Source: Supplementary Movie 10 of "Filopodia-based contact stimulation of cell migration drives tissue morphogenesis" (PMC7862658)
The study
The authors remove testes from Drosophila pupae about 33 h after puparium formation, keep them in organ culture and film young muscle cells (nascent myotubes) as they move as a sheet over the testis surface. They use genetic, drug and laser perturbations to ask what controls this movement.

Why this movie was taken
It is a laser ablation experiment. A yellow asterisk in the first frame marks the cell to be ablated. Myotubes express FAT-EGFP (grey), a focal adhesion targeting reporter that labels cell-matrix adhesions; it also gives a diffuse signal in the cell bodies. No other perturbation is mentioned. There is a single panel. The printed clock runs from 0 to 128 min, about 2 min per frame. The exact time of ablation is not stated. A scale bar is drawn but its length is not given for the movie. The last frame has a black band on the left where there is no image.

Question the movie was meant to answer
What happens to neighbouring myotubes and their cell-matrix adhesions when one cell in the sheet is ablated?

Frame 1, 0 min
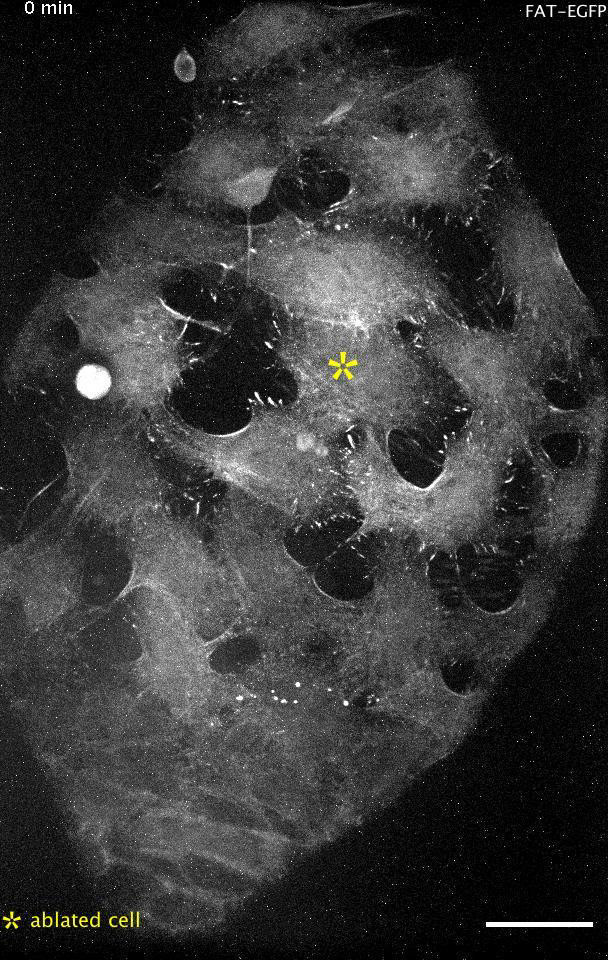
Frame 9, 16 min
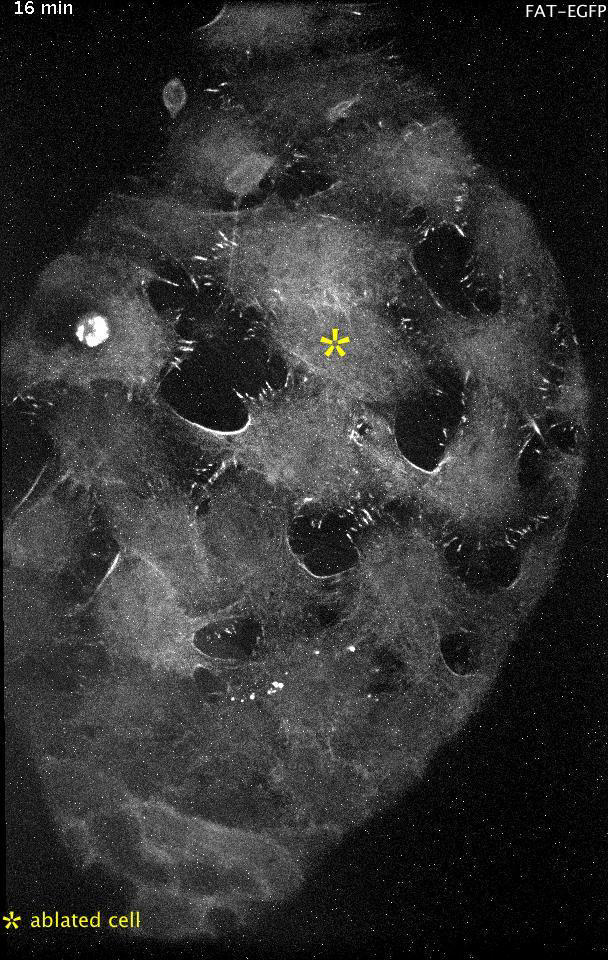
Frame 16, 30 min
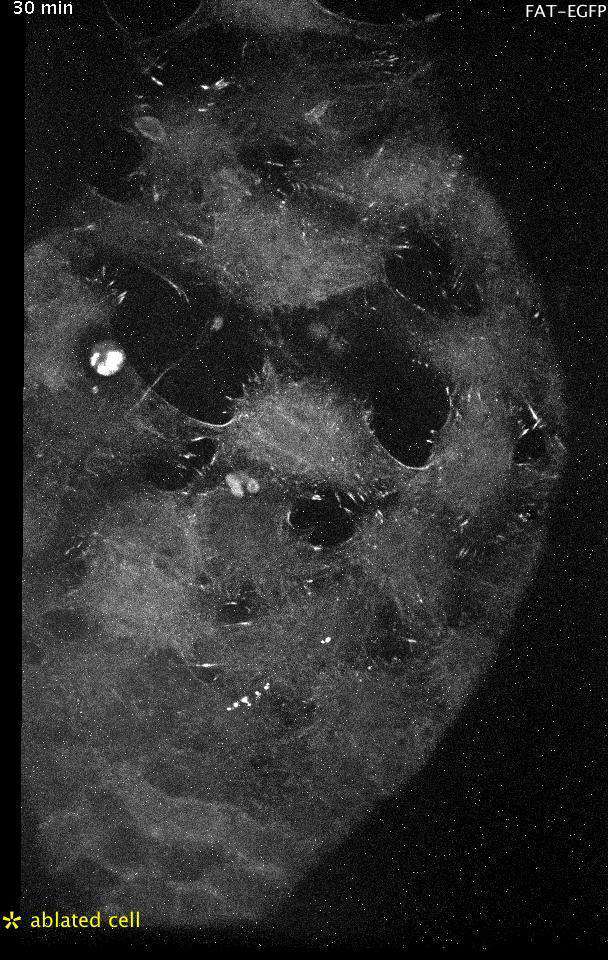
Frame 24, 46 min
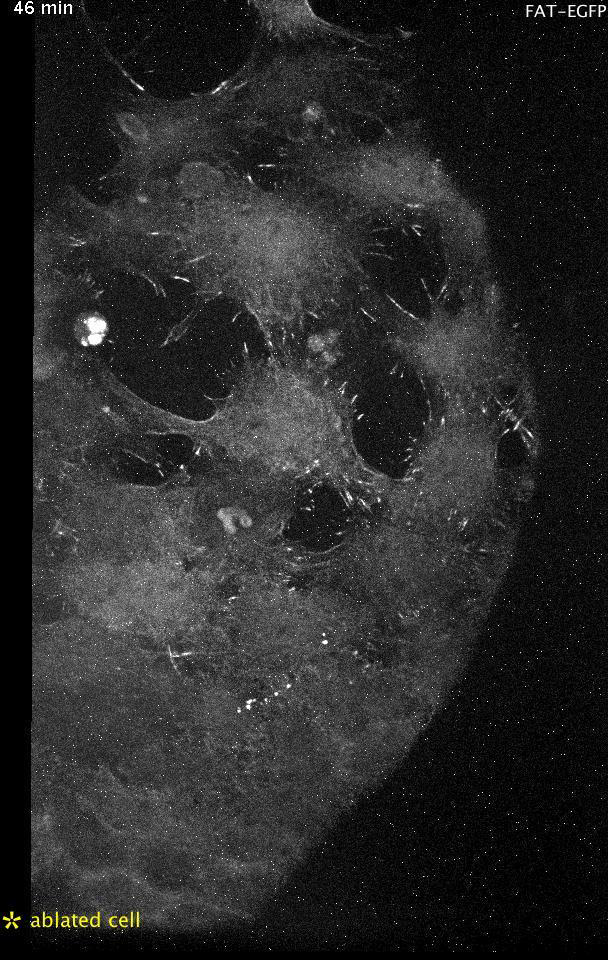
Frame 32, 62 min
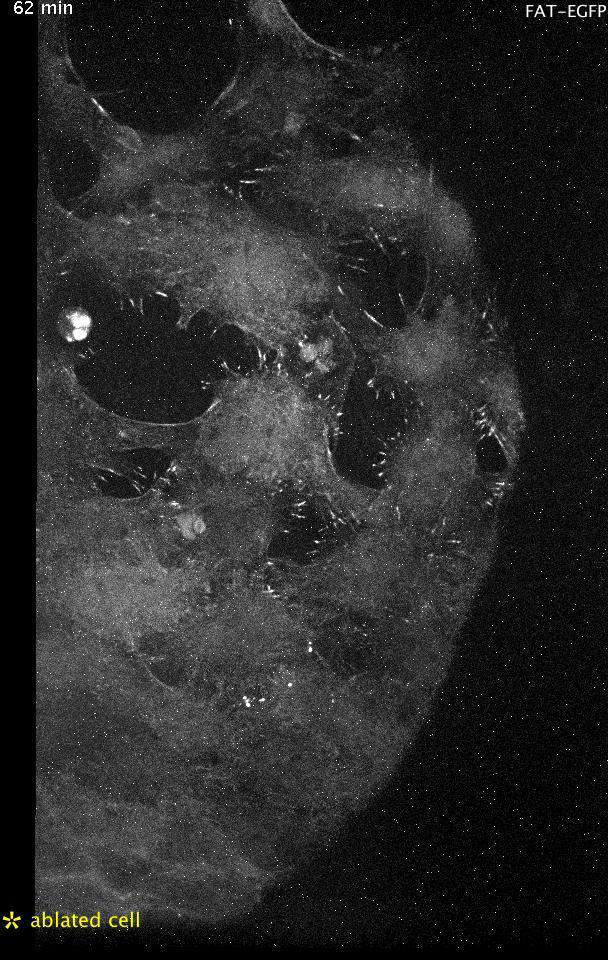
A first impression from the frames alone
Freshly freed edges advance within minutes, while old free edges beside them mostly hold. Seen: after the cell disappears at 28-30 min, processes from both neighbours meet or nearly meet across its place by 38-40 min, with new streaks along them. The large opening next to it never closes in 128 min, and its smooth arc lasts most of that time. Inference: open space alone does not set the response. Recent loss of a cell contact, or a damage signal, may make an edge temporarily protrusive before it settles into an arc. Known from other work: in neural crest cells, N-cadherin contacts dismantle nearby matrix adhesions (PMC5988567). Limits: this is one ablation, the gap is narrower here than across the large opening, and focus may have shifted at the cut.

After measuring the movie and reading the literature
Freshly exposed muscle-cell edges bridge a laser hole
In one laser experiment on the fly testis, the two neighbours of a destroyed young muscle cell bridged its place in about ten minutes while three older holes nearby changed little in area over 16 minutes, but some old edges also moved and two other ablation movies did not show the contrast.

The tests this claim most needs could not be run: there is one wound, no sham cut, no junction-only cut and no actin label. The one available test, other ablation movies, came out against a general rule. In Movies 14 and 15 fresh gaps shrank, but with no consistent advantage over old ones (0 of 2). Those cuts were wider and used another reporter, so they limit the claim without refuting it here.

In this movie the contrast is real. A laser removed one young muscle cell from a sheet on the fly testis between frames 15 and 16. After local registration, the gap narrowed from 65 to 10 px in 8 min along its fastest column, from both sides. Thin or dim processes bridged it; at a stricter threshold, gaps of 14-53 px remained at frame 22. Adhesion spots in the wound rose from 4 to 16. By one common measure the wound lost 92% of its dark area in 16 min, while three of three old openings lost 15% or less, including one that started at almost the same area, 2397 against 2416 px. So opening size alone does not explain the difference. The smooth arc of the large old opening moved 0-6 px in 10 min.

Several readings go the other way. One stretch of the upper neighbour's old edge seemed to advance 27 px, though a fibre crosses it. One column of the similar-sized opening narrowed at one threshold and not steadily at another. That opening had halved before the cut. The right-hand opening's bottom arc retreated, then advanced about 45 px. The large opening dipped and regrew, and the wound's left margin reopened. Faint strands already crossed part of the wound in its first frame, so some bridging may have used processes already there.

The cause is untested. My preferred inference is that edges have two states: unrestrained edges extend filopodia with adhesions, and edges under an actin cable do not. The paper measures near-zero adhesions on cable edges and says cells enter free space but leave larger gaps ringed by cables. A temporary memory of lost contact, or a local damage signal, is not excluded.

The paper already reports the wound filling from this same field, in Fig. 3o. Recovery of adhesions after contact loss is known in neural crest, and cables restraining crawling is known in epithelial gaps, where however concave cabled edges move fastest. What remains new is a contrast between new and old openings, measured once.

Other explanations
1. Temporary memory of lost contact. For: wound loses 92% of its area, a similar-sized old opening none. Against: no fresh-edge advantage in 2 of 2 other ablation movies; some old edges advance. Likelihood 0.1.
2. Local damage signal. For: debris in the gap, immediate response. Against: 3 of 3 nearby old openings change little, which does not exclude a very local signal. No sham ablation exists in the movies opened. 0.1.
3. Pre-existing interdigitated processes, uncovered and thickened. For: strands at x260-300 in frame 16; the paper describes interdigitating filopodia at contacts. Against: x285-300 starts as a 65 px gap and narrows from both sides. 0.15 as main cause.
4. Focus or registration artefact. Against: stable contrast, near-stationary arc. 0.02.
The rest is unassigned.

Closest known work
PMC7862658 (opened, source, nearest): same field and same wound filling. Left as new: the measured contrast with old openings in the same movie, n = 1.
PMC4510701 (opened, passages): in damage-free epithelial gaps, edge curvature sets velocity, cables hold back crawling, and releasing cable tension frees it. Differs: epithelium, lamellipodia, and its concave edges with thick cables move fastest, unlike the near-stationary arc here.
PMC5988567 (opened, passages): neural crest; matrix adhesions vanish at N-cadherin contacts and increase near the former contact once cells separate. Differs: separation after collision, no killed neighbour, no old-edge comparison.
PMC5735930, PMC5769643 (search openings only): crawling and purse-string closure in Clytia; earlier testis myotube migration.

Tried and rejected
Whole-frame registration replaced by local registration. Repeated frames and bleaching rejected as causes. Most top-edge traces of the large opening jump because of dim tissue and a drifting fibre; the x205-225 trace is kept as evidence against. The small opening beside the ablated cell looked as if it closed before ablation, but its count was too unstable to use. Opening size alone rejected by the lower-middle area, with one column against. 'Old edges never advance' rejected. Tests that could not be run: replicate single-cell ablations, sham ablation, junction-only cuts, actin or N-cadherin label in this field.

